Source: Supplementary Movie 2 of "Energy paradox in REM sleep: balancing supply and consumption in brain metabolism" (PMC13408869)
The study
The authors image the cortex of live, head-fixed mice through the intact skull with a wide-field fluorescence microscope during natural sleep, and ask how blood volume and metabolites relate to brain state.

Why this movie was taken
It compares the total and fast parts of the blood-volume signal. Both maps show the left hemisphere. The signal is directly excited YFP (dYFP) in brain cells; blood absorbs the light, so lower dYFP means more blood volume. Left: ΔF/F of dYFP. Right: the same signal band-pass filtered at 0.05–0.2 Hz ('fast component'). The maps have no colour bar, so the sign on the right is uncertain; mouse line and map orientation are not stated. Below: ECoG spectrum (0–20 Hz), ECoG and neck-muscle EMG, with NREM and REM marked (REM shaded blue); the red vertical line appears to mark current time. The heading gives the state. Time bar 100 s; playback speed not given. No spatial scale.

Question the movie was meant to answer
How do the total and fast blood-volume signals vary over space and time in NREM and REM sleep, and do they differ between the states?

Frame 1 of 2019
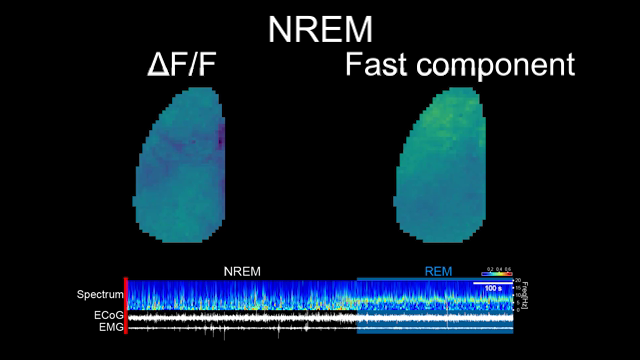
The system is the cortex of a sleeping mouse, where neurons, astrocytes and a dense vascular network share one energy supply. Smooth muscle on arteries and arterioles sets vessel diameter, responding to local neural activity, to neuromodulators such as noradrenaline, and to its own rhythmic contractions (vasomotion, near 0.1 Hz in other work). When vessels widen, extra haemoglobin absorbs light and dYFP falls, so the YFP-expressing cells act as a backlight for blood volume. The filtered map isolates swings lasting about 5–20 s; the total map also keeps slower shifts. The experiment asks how both behave as roughly 10 minutes of NREM give way to REM, when other studies report large rises in cortical blood volume.

The animal is now at the start of the NREM record: the ECoG spectrum here is weighted to low frequencies and neck-muscle tone is low, whereas the later REM stretch carries a steady theta band. Total dYFP is fairly even, apart from a mid-hemisphere band and a strip along the presumed midline that probably hold more blood, perhaps near large veins. The fast component differs between the narrow, probably frontal, end and the broad end, suggesting that these regions are at different points in their vascular fluctuations. One frame cannot show a rhythm or its direction.

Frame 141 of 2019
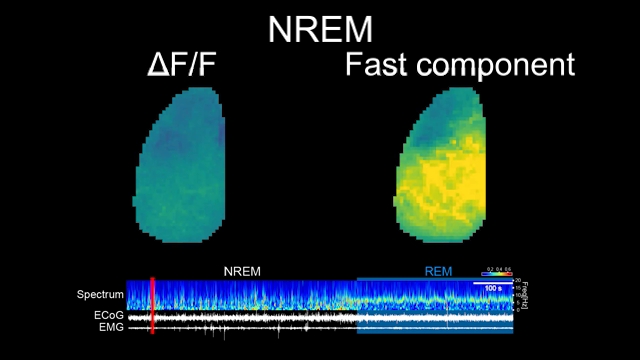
During about 70 s of uninterrupted NREM, the cortical vessels first change blood volume by region, then join in large swings that cross most of the hemisphere. For about 50 s the fast component shows mainly local dips and rises in the frontal-lateral cortex, midline and lateral edge. Frontal-lateral cortex then fills and, within about 6 s, nearly the whole hemisphere empties (high fast dYFP), most strongly frontal-laterally. Posterior-medial cortex refills about 6 s later along branching, vessel-like lines while frontal-lateral cortex is still turning down. It then empties strongly again, about 12–14 s after the first peak, while the frontal-lateral region stays near neutral.

The strong frontal-lateral patch and the posterior branches also appear in total dYFP, so the fast map keeps the dYFP sign: high values mean less blood, as vessels narrow or recover from dilation. The total changes are modest beside the fast ones, suggesting that the fast map is scaled more sensitively.

Neck-muscle tone stays low, so overt movement is an unlikely cause. The roughly 12–14 s spacing fits slow vasomotion; local neural activity and fluctuating noradrenaline remain possible. The mid-hemisphere band noted earlier soon faded, favouring transient dilation over fixed venous anatomy.

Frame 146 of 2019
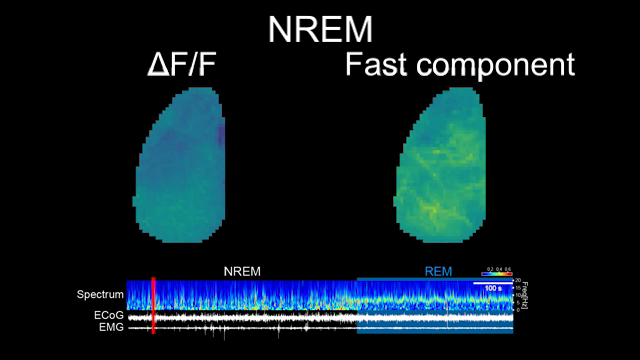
During these roughly 2.5 s of NREM, the central and posterior-medial cortex begins to refill with blood as its vessels relax. The fast component there drops about two-thirds of the way from its high toward neutral, and total dYFP falls too, most in the centre and less at the posterior end. Both maps move together, supporting the idea that they share a sign. Frontal-lateral cortex, already near neutral in the fast map, barely changes, so the regional contrast fades because the posterior side falls.

What remains high follows thin, branching lines, probably surface vessels, which may swing more strongly or refill later than the surrounding capillary bed. Arteries and veins cannot be told apart here.

Total dYFP also declines into mid-hemisphere and deepens at a midline spot. Since the fast signal is falling over most of the same tissue, this is probably the filling phase of the same swing; a slower rise in blood volume is not needed to explain it. Muscle tone stays low and NREM continues, so no state change is involved; vasomotion or fluctuating arousal tone could drive this.

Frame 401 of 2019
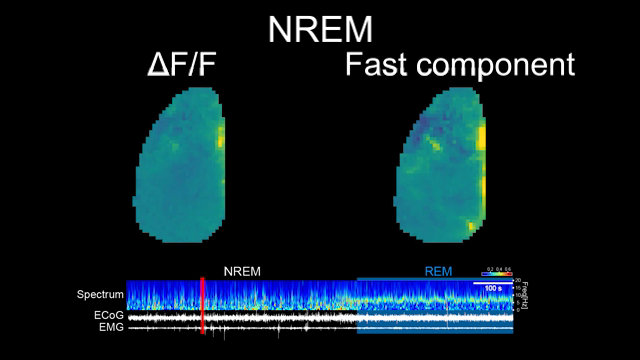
Over roughly 125 s of continuing NREM, cortical vessels cycle repeatedly, with frontal-lateral cortex most often the strongest and the order of filling changing from cycle to cycle. At first central cortex fills deeply: fast dYFP falls to the apparent display floor across mid-hemisphere, the low band moves forward and sideways, and emptying follows the same back-to-front path over about 20 s. Later the sequence runs the other way: after a broad emptying, frontal-lateral cortex fills first and posterior cortex follows along branching vessels about 4 s later. Between these sweeps, frontal-lateral and frontal-medial cortex empty several times while posterior cortex changes less. A short frontal-lateral streak, probably a surface vessel, is sometimes out of phase with its surroundings.

Total dYFP shows the large sweeps clearly, including their branches, so they are real volume changes; it barely registers several of the frontal surges.

Because both directions occur, a single fixed pacemaker region is unlikely; shifting neural drive, arteriolar reactivity or noradrenergic tone could set the order. The midline strip swings between strongly blood-rich and blood-poor, so its earlier deepening was not a sustained rise. Large dural or pial veins, or slight brain movement at this edge, could contribute.

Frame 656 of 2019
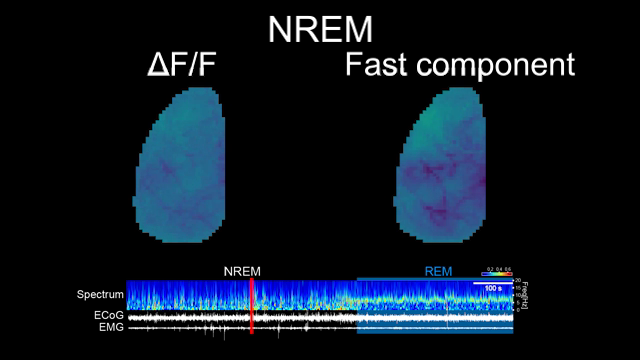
Over about 125 s of continuing NREM, the frontal-lateral cortex makes the strongest vascular swings, while central and posterior patches pulse more weakly. Frontal-lateral fast dYFP rises and falls repeatedly, and about 85 s in it drops to the apparent display floor. Total dYFP falls to its own floor there within about 4 s, so this is a large, focal gain in blood volume rather than filter overshoot. Some 6 s later the same territory rebounds to a strong high in both maps, showing that its vessels overshoot toward constriction before settling. Central and posterior cortex change much less during this cycle.

Near the end most of the hemisphere empties mildly, then posterior-central cortex fills along branching lines, probably surface vessels, while frontal-lateral cortex is near neutral. Total dYFP dips in the same central and posterior tissue, within the range of other NREM swings, so it need not mark a slower rise. The streak noted earlier mostly follows its surroundings and is better read as a strongly pulsing vessel.

The EMG shows brief bursts in the first half of this interval. Microarousals constrict pial arteries in other work (PMC9941497), but the deepest filling comes about 30 s after the last burst, so a direct link is doubtful. Slight movement could affect the midline spot.

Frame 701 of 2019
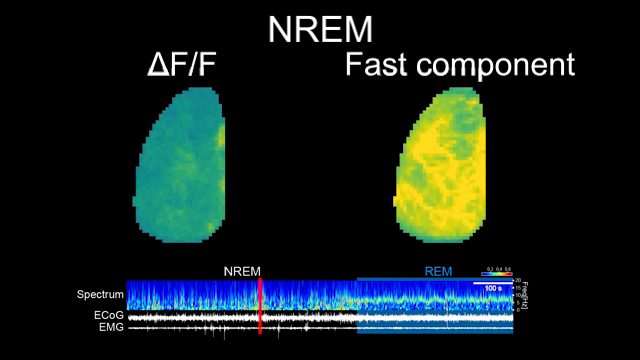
Over about 22 s of NREM, the cortical vessels go through a large cycle of emptying, filling and emptying again, with frontal-lateral cortex leading and posterior cortex following about 2–4 s later. High fast dYFP, meaning less blood, appears in lateral cortex and then posteriorly along branching vessels. Frontal-lateral cortex then fills strongly, and the filling extends backward along the vessel branches. Finally the frontal-medial region empties, followed by nearly the whole hemisphere. Similar phases recur after roughly 15–20 s, within the slow vasomotion range.

The repeated order supports a front-to-back spread in this cycle, but delayed regional dilation could look the same as propagation along vessel walls. Total dYFP follows the deep filling, lowest frontal-laterally and along the branches, and ends above its usual level, so the gain in blood volume is brief and fully reversed.

The EMG shows no burst here, so gross movement is unlikely. A brief noradrenaline rise could have synchronised the final, probably constrictive phase, but noradrenaline is not measured.

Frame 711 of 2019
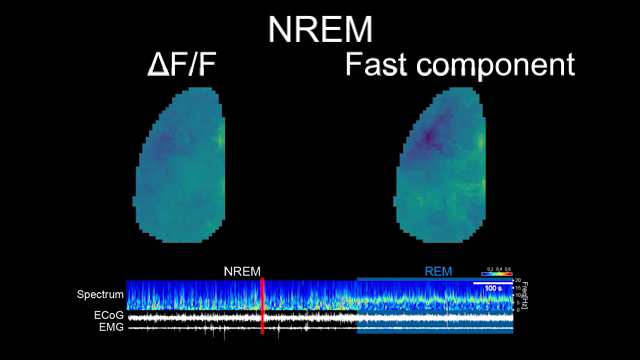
During these roughly 5 s of NREM, cortical vessels refill from front to back, ending the widespread emptying. Frontal-medial cortex turns first: its fast dYFP is already falling while posterior-medial cortex still climbs. Frontal-lateral cortex follows, then the posterior cortex drops from high to near neutral within about the last 1.5 s. Before that drop, thin lines running toward the posterior midline stay high, suggesting that some surface vessels refill later than the surrounding bed.

Frontal-lateral cortex ends with the deepest dip, and total dYFP falls in the same place, so this is probably a real gain in blood volume. Posteriorly, total dYFP also falls from its high but only back to about its usual level, so the large fast swing there is mostly the end of the emptying.

The lag now appears in both emptying and refilling, strengthening the front-to-back order of this cycle. Muscle tone stays quiet. Noradrenaline swings in NREM typically take tens of seconds in other work, so this quick reversal fits vasomotion or local neural drive better than a slow noradrenergic cycle alone, though a brief pulse remains possible.

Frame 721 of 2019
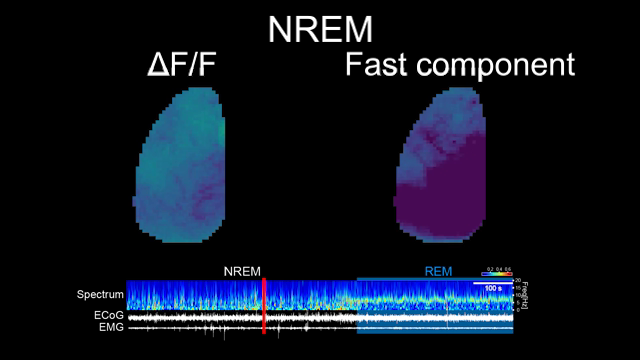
The posterior and central cortex now fills with blood in a large, near-synchronous swing, about 2–4 s after frontal-lateral cortex, extending the front-to-back order. In the first 2.5 s, fast dYFP deepens frontal-laterally and also falls along branching lines in central and posterior-medial cortex. Within the next 1.5 s the frontal-lateral region starts to recover, apart from a vessel-like streak, while low signal merges across most of the posterior half and then holds. That uniform low area probably sits at the bottom of the display scale, so its depth and sharp border should not be over-read.

Total dYFP also falls posterior-medially, along branches, to about half its usual level on the display scale, so this is a real gain in blood volume. The branches dip before the tissue between them, as expected if dilating pial arteries feed the bed; larger swings in big vessels could look the same. This weakens the earlier idea that surface vessels refill late.

The EMG shows no clear burst and NREM continues, so vasomotion, local neural drive or falling noradrenaline remain candidates.

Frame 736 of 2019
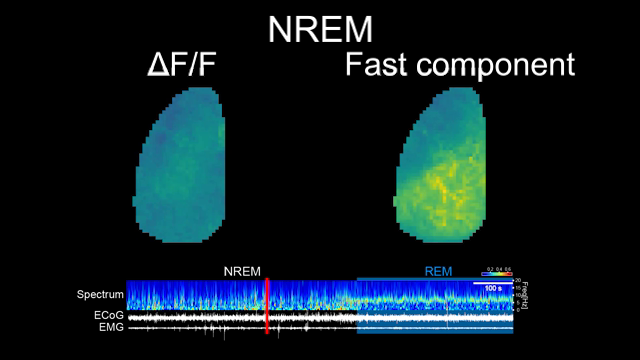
The posterior cortex empties of the blood it just took in, again following frontal-lateral cortex by a few seconds. Over the first 4 s, frontal-lateral fast dYFP climbs above neutral while the posterior half remains low. The posterior signal then rises quickly, crossing neutral within about 2 s and ending high as frontal-lateral cortex turns down again. The previous posterior high peaked roughly 16 s ago, a spacing within the vasomotion range.

The branching vessels are the last to leave the low phase, yet among the highest at the end. This favours larger swings in surface vessels, with somewhat late emptying, over the earlier idea that they simply lead the bed.

Total dYFP confirms the filling, dipping along the same branches before recovering, but it ends nearly even. The posterior fast high is therefore probably mostly a return to baseline, with band-pass filtering possibly exaggerating the overshoot. No EMG burst accompanies the reversal, so vasomotion or changing local neural drive remains likelier than arousal.

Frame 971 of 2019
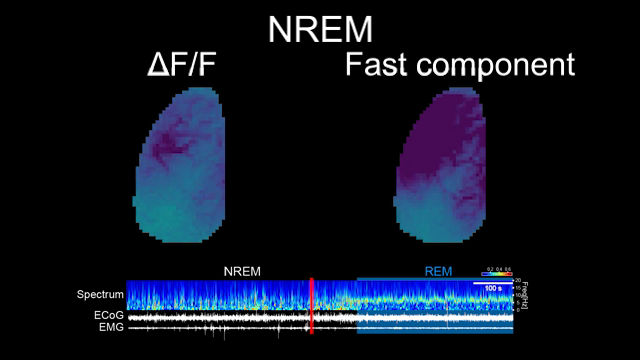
The frontal-lateral cortex now takes in a large volume of blood, after about 110 s of NREM in which the vessels kept cycling in changing patterns. In that stretch a broad emptying about 35 s in is followed by a strong filling that starts in central cortex and then moves into frontal-lateral cortex, against the earlier front-to-back order; frontal-lateral cortex also empties focally about 65 s in. Some 7 s before this moment most of the hemisphere is blood-poor. Then, within about 4–6 s, fast dYFP drops to the apparent display floor across frontal-lateral cortex and along medial branches. Total dYFP falls there too, deepest along a branching, vessel-like path, so this is a real filling, though the frontal-lateral gain about 200 s earlier was deeper. Posterior-lateral cortex is largely spared.

An EMG burst ends roughly 12 s before this moment. In other work microarousals constrict pial arteries (PMC9941497), so the brief emptying after the burst and the rebound dilation could be its echo; here that remains a guess. The midline strip turned high before the burst and then reversed, so the burst cannot explain its rise; venous volume or brain shift could. REM is still almost 2 min away.

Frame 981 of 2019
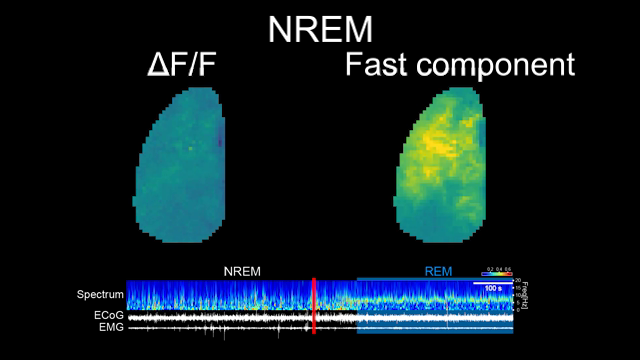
The frontal-lateral cortex gives back the blood it had just taken in, within about 5 s, as its vessels probably reconstrict. Tissue between central branches recovers first. By mid-interval fast dYFP is close to neutral across most of the region, except along a branched, vessel-like path where total dYFP had been lowest. This again supports surface vessels emptying slightly late. The region then climbs well above neutral, while total dYFP ends nearly even, so the fast high is probably a return to baseline exaggerated by the filter.

Posterior-lateral cortex shows only a small drop in total and fast dYFP as the frontal signal recovers, so the suggested later filling was at most modest: this swing stayed largely frontal. A midline spot remains low in total dYFP, perhaps blood held in a large draining vein, though edge movement could mimic it.

The EMG is quiet again, and the rapid reversal suggests a transient dilation, from vasomotion or a brief post-arousal response, rather than the start of a sustained pre-REM rise.

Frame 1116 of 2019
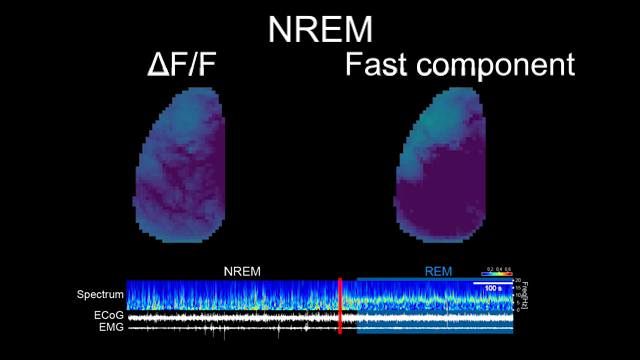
The posterior and central cortex now takes in the largest volume of blood seen so far, about 40 s before scored REM. For most of the preceding 67 s or so, total dYFP stays close to baseline while strong fast swings continue: a nearly hemisphere-wide emptying within the first few seconds, another about 18 s in, and posterior-medial fillings between and after them. About 10 s before this moment, posterior cortex is high in the fast map along oblique branches, while total dYFP is already sinking in frontal-lateral cortex and at the midline. Posterior cortex then turns quickly: total dYFP falls to well under half its usual level within about 6 s, deepest along branches and near the midline, so this is a real gain in volume.

The frontal-lateral cortex looks spared in the fast map, but its total dYFP has fallen too, more gradually; only the frontal tip stays near its usual level. Its share of the filling is therefore slower than the fast band. The EMG is quiet, making arousal an unlikely trigger. Noradrenaline falls before REM in other work, so vessels may be losing constrictor tone, but one moment cannot show whether the filling lasts.

The midline spot flips sign repeatedly, making edge movement likelier than the blood retention proposed earlier.

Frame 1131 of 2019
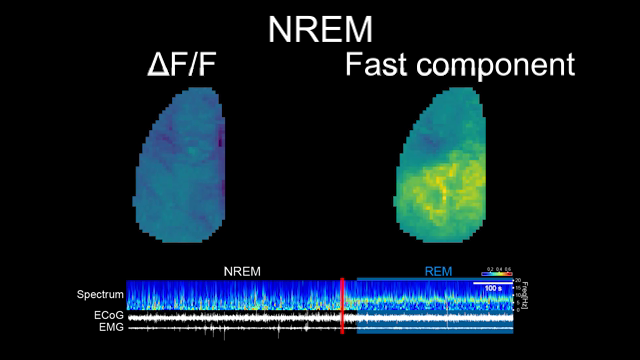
The posterior and central cortex fills further and then gives back roughly two-thirds of that blood within about 7 s, so a large transient swing rides on a smaller gain that remains. For about the first 1.5–2 s, total dYFP keeps falling until tissue between the branches is as low as the branches themselves, and about two-fifths of the hemisphere sits at the display floor. Over the next 3–4 s both maps recover widely, leaving thin oblique lines still low, probably surface vessels that empty late, perhaps draining veins.

In the last 2 s or so, posterior-central fast dYFP climbs well above neutral, highest along different branches, possibly strongly pulsing arteries. Total dYFP, however, ends below its usual NREM level nearly everywhere, most in frontal-lateral cortex. The fast high is therefore return from the swing, exaggerated by the filter, and not real emptying below baseline.

The EMG stays quiet, favouring reconstriction through vasomotion or local neural drive over arousal. Pial arteries begin to dilate in the transitional sleep before REM in other work (PMC9941497); the incomplete recovery, about 35 s before scored REM, would fit such an onset but cannot yet prove it.

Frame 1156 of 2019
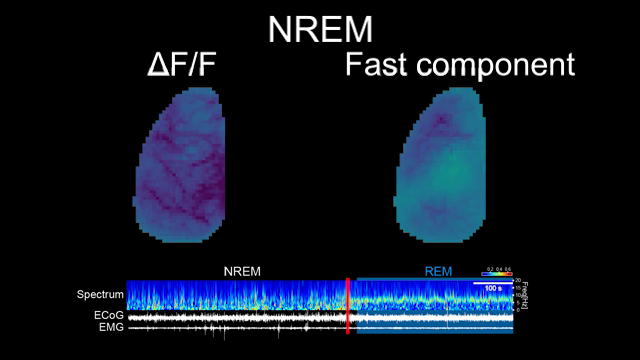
The cortical vessels now keep a gain in blood volume across nearly the whole hemisphere, and this part of it is slow. First the emptying spreads forward: within about 2–3 s, high fast dYFP extends from posterior into frontal cortex, strongest along branching vessels. Over the next 4 s posterior cortex returns to neutral while frontal cortex lags, another back-to-front order showing that frontal cortex does not always lead. Even at the height of this emptying, total dYFP only just reaches the lower part of its usual NREM range.

Over the last 8–10 s, total dYFP falls to about two-fifths of its usual level, deepest along branches, in frontal-lateral cortex and posterior-medially. Fast dYFP dips mainly in frontal-lateral cortex and is near neutral centrally, so the 0.05–0.2 Hz swings cannot account for the wider filling.

A sustained dilation has probably begun, about 20–30 s before scored REM, as a theta-like band emerges in the ECoG. Pial arteries dilate during the transitional state before REM in other work too (PMC9941497). With the EMG quiet, falling noradrenergic tone or rising neural drive are plausible causes; persistence will test this.

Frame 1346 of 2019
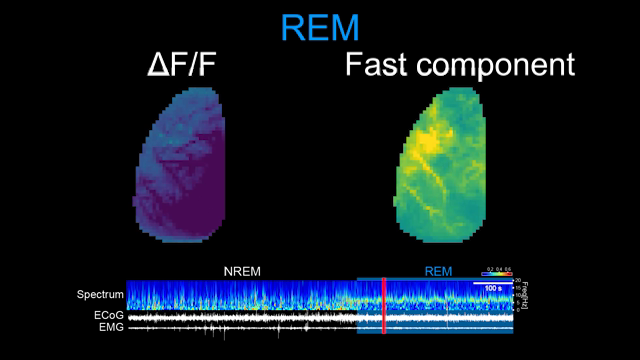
The cortex enters REM with its blood volume already raised, and the slow gain then deepens from posterior-medial cortex outward. The filling that began before REM peaks around scored onset, when central cortex is near the display floor along branches and between them. It partly eases over the next 15–35 s, mainly in frontal cortex, but total dYFP never regains its NREM level, so the dilation has lasted since before REM. From about 30 s in, total dYFP falls posterior-medially and by about 60 s it is at the floor there.

Fast swings ride on this shift. Frontal-lateral vessels empty along branches about 55–60 s in, fill to near the floor about 65 s in together with most of the hemisphere, and empty strongly again as the interval ends. The frontal-lateral cortex is therefore not spared; it alternates while the posterior filling holds. This breadth and persistence make edge movement an unlikely cause, although YFP's pH sensitivity could contribute.

The ECoG shows steady theta and the EMG is quiet. In other work REM brings large pial dilation (PMC9941497) and raised activity in retrosplenial and visual cortex (PMC9653484); loss of noradrenergic constrictor tone plus such regional drive could explain this pattern.

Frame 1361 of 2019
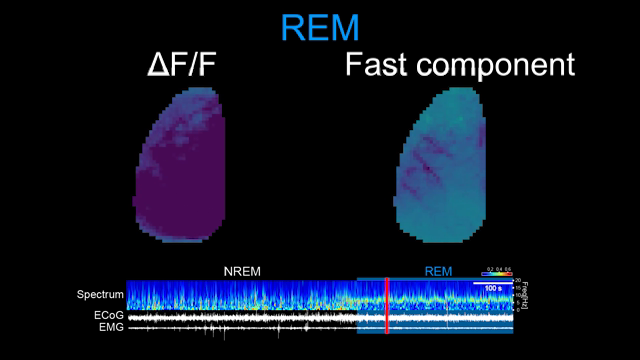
The REM blood-volume rise now takes back most of the frontal-lateral cortex within about 7 s, as the local emptying there ends. That region first empties a little further, its fast dYFP peaking within about 1.5 s, then returns through neutral to mildly low. As it refills, total dYFP there drops to about a fifth of its usual NREM level, and about two-thirds of the hemisphere now sits at the apparent display floor. Only the frontal, frontal-lateral and posterior margins remain clearly above it. Frontal cortex thus joins the dilation later and less steadily than posterior cortex.

Central branches turn low in the fast map before more lateral ones, and oblique vessels that were high at the start end among the lowest. This fits pial vessels widening in a back-to-front order, and a vessel-shaped dip is hard to explain by YFP's pH sensitivity. Elsewhere the fast signal is only mildly low and fairly uniform, so the swing adds modestly to a larger, slower dilation. With theta steady and EMG quiet, withdrawal of noradrenergic tone probably lets vessels relax widely, though neural drive could contribute.

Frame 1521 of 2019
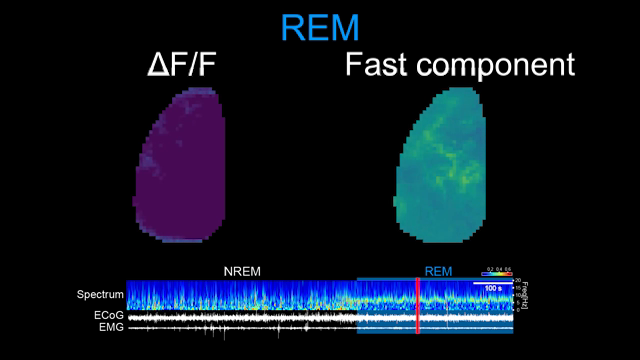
REM cortex holds its large blood-volume gain for another 80 s or so, and the dilation takes in the remaining frontal-lateral tissue in steps. Total dYFP stays at the apparent display floor medially and posteriorly. Frontal-lateral cortex comes and goes at first: it is still above the floor for about 15 s, reaches it about 20 s in, lifts off again a few seconds later with a brief emptying, and is nearly all at the floor by about 65 s.

Fast fluctuations persist on top of this dilation. About 6–10 s in, central and lateral branches empty just after frontal-lateral cortex fills. About 38 s in, posterior-central vessels show a stronger emptying phase, highest along branches, yet total dYFP over most of that tissue stays at the floor: the swing is too small to undo the slow gain. A mid-lateral patch does lift slightly. About 15 s later central branches are mildly low; later swings are weak, ending with a faint branched high. Dilated vessels thus still pulse, probably through vasomotion or local drive.

With theta steady and EMG quiet, sustained loss of noradrenergic tone remains plausible. Clipping hides whether volume is still rising.

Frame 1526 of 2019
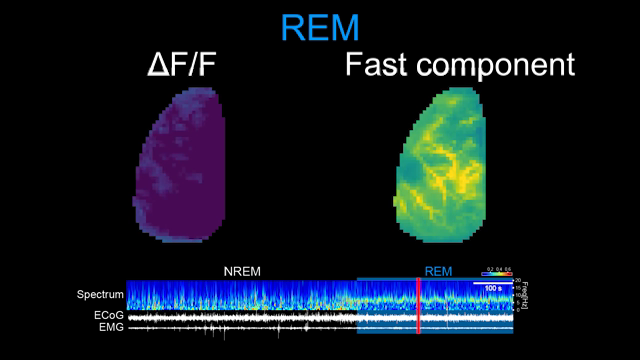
The surface vessels of the REM cortex enter a strong, nearly synchronous emptying phase while the slow dilation persists. Within about 1.5 s, fast dYFP rises along branches from frontal-lateral to posterior-medial cortex and along an oblique posterior-lateral vessel that was barely visible before, then largely holds. The faint branched high I read as a weak swing was therefore the start of this larger one. Tissue between the branches rises less, and a mid-lateral patch stays near neutral, so large pial vessels probably carry most of the swing.

Total dYFP lifts slightly off the floor frontal-laterally and at a small central patch on these branches, confirming a modest loss of blood. Medial and posterior cortex remains clipped even where the fast high is strongest, so any loss there is hidden.

Such coordinated timing suggests brief arteriolar constriction from vasomotion or a shared neural or neuromodulatory input. Theta persists and the EMG is quiet, making arousal unlikely.

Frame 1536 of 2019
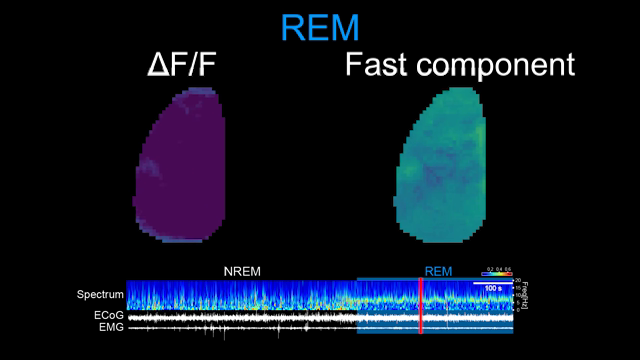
The REM cortex refills within about 5 s, so the emptying was a brief swing riding on the sustained dilation. For the first second vessels keep losing blood, and high fast dYFP broadens into the posterior tissue between branches. By about 3.5 s most of the hemisphere is near neutral. Central vessels turn first, while an oblique posterior-lateral vessel stays high before it too drops in the last 1.5 s. Central branches, among the highest at the peak, end lowest, as expected if large pial vessels carry the biggest swings. The oblique vessel's delay could reflect a later arteriolar phase or a slowly refilling vein.

The mid-lateral patch I described as staying near neutral instead moves oppositely: it ends slightly high in the fast map and just off the floor in total dYFP, so local tone or drive probably differs there. Elsewhere total dYFP returns to the floor, confirming frontal-lateral refilling. Theta persists and the EMG is quiet, favouring vasomotion or a brief neural or neuromodulatory input over arousal.

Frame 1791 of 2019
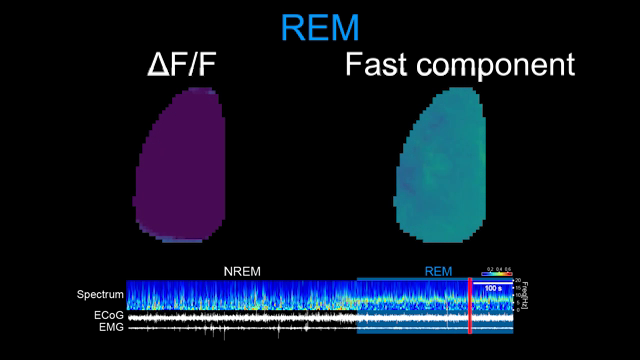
The REM cortex sustains its dilation for another 125 s or so, and blood volume even rises at most of the last spared frontal margin. Total dYFP ends at the apparent display floor almost everywhere, including the mid-lateral patch, whose difference was temporary.

Fast swings continue on top, but weaker and more regional than in NREM. Oblique posterior-lateral vessels empty about 22 s in, frontal-lateral cortex empties and fills about 32 and 40 s in. The two territories then alternate: frontal-lateral cortex empties at about 59 s, posterior-lateral vessels at about 66 s while frontal-lateral cortex fills, and frontal-lateral cortex again at about 82 s. After that only smaller frontal-lateral swings remain. Such opposition points to local drive or local vasomotion rather than one shared constrictor pulse. Total dYFP lifts off the floor only in scattered lateral or frontal patches, so these losses are small beside the slow gain.

Theta persists and the EMG stays quiet. A brief ECoG transient comes just after the posterior emptying, so it cannot explain it; a twitch or artefact is possible. Vasomotion or phasic REM drive could pulse vessels that low noradrenergic tone keeps wide. Clipping still hides any further rise.

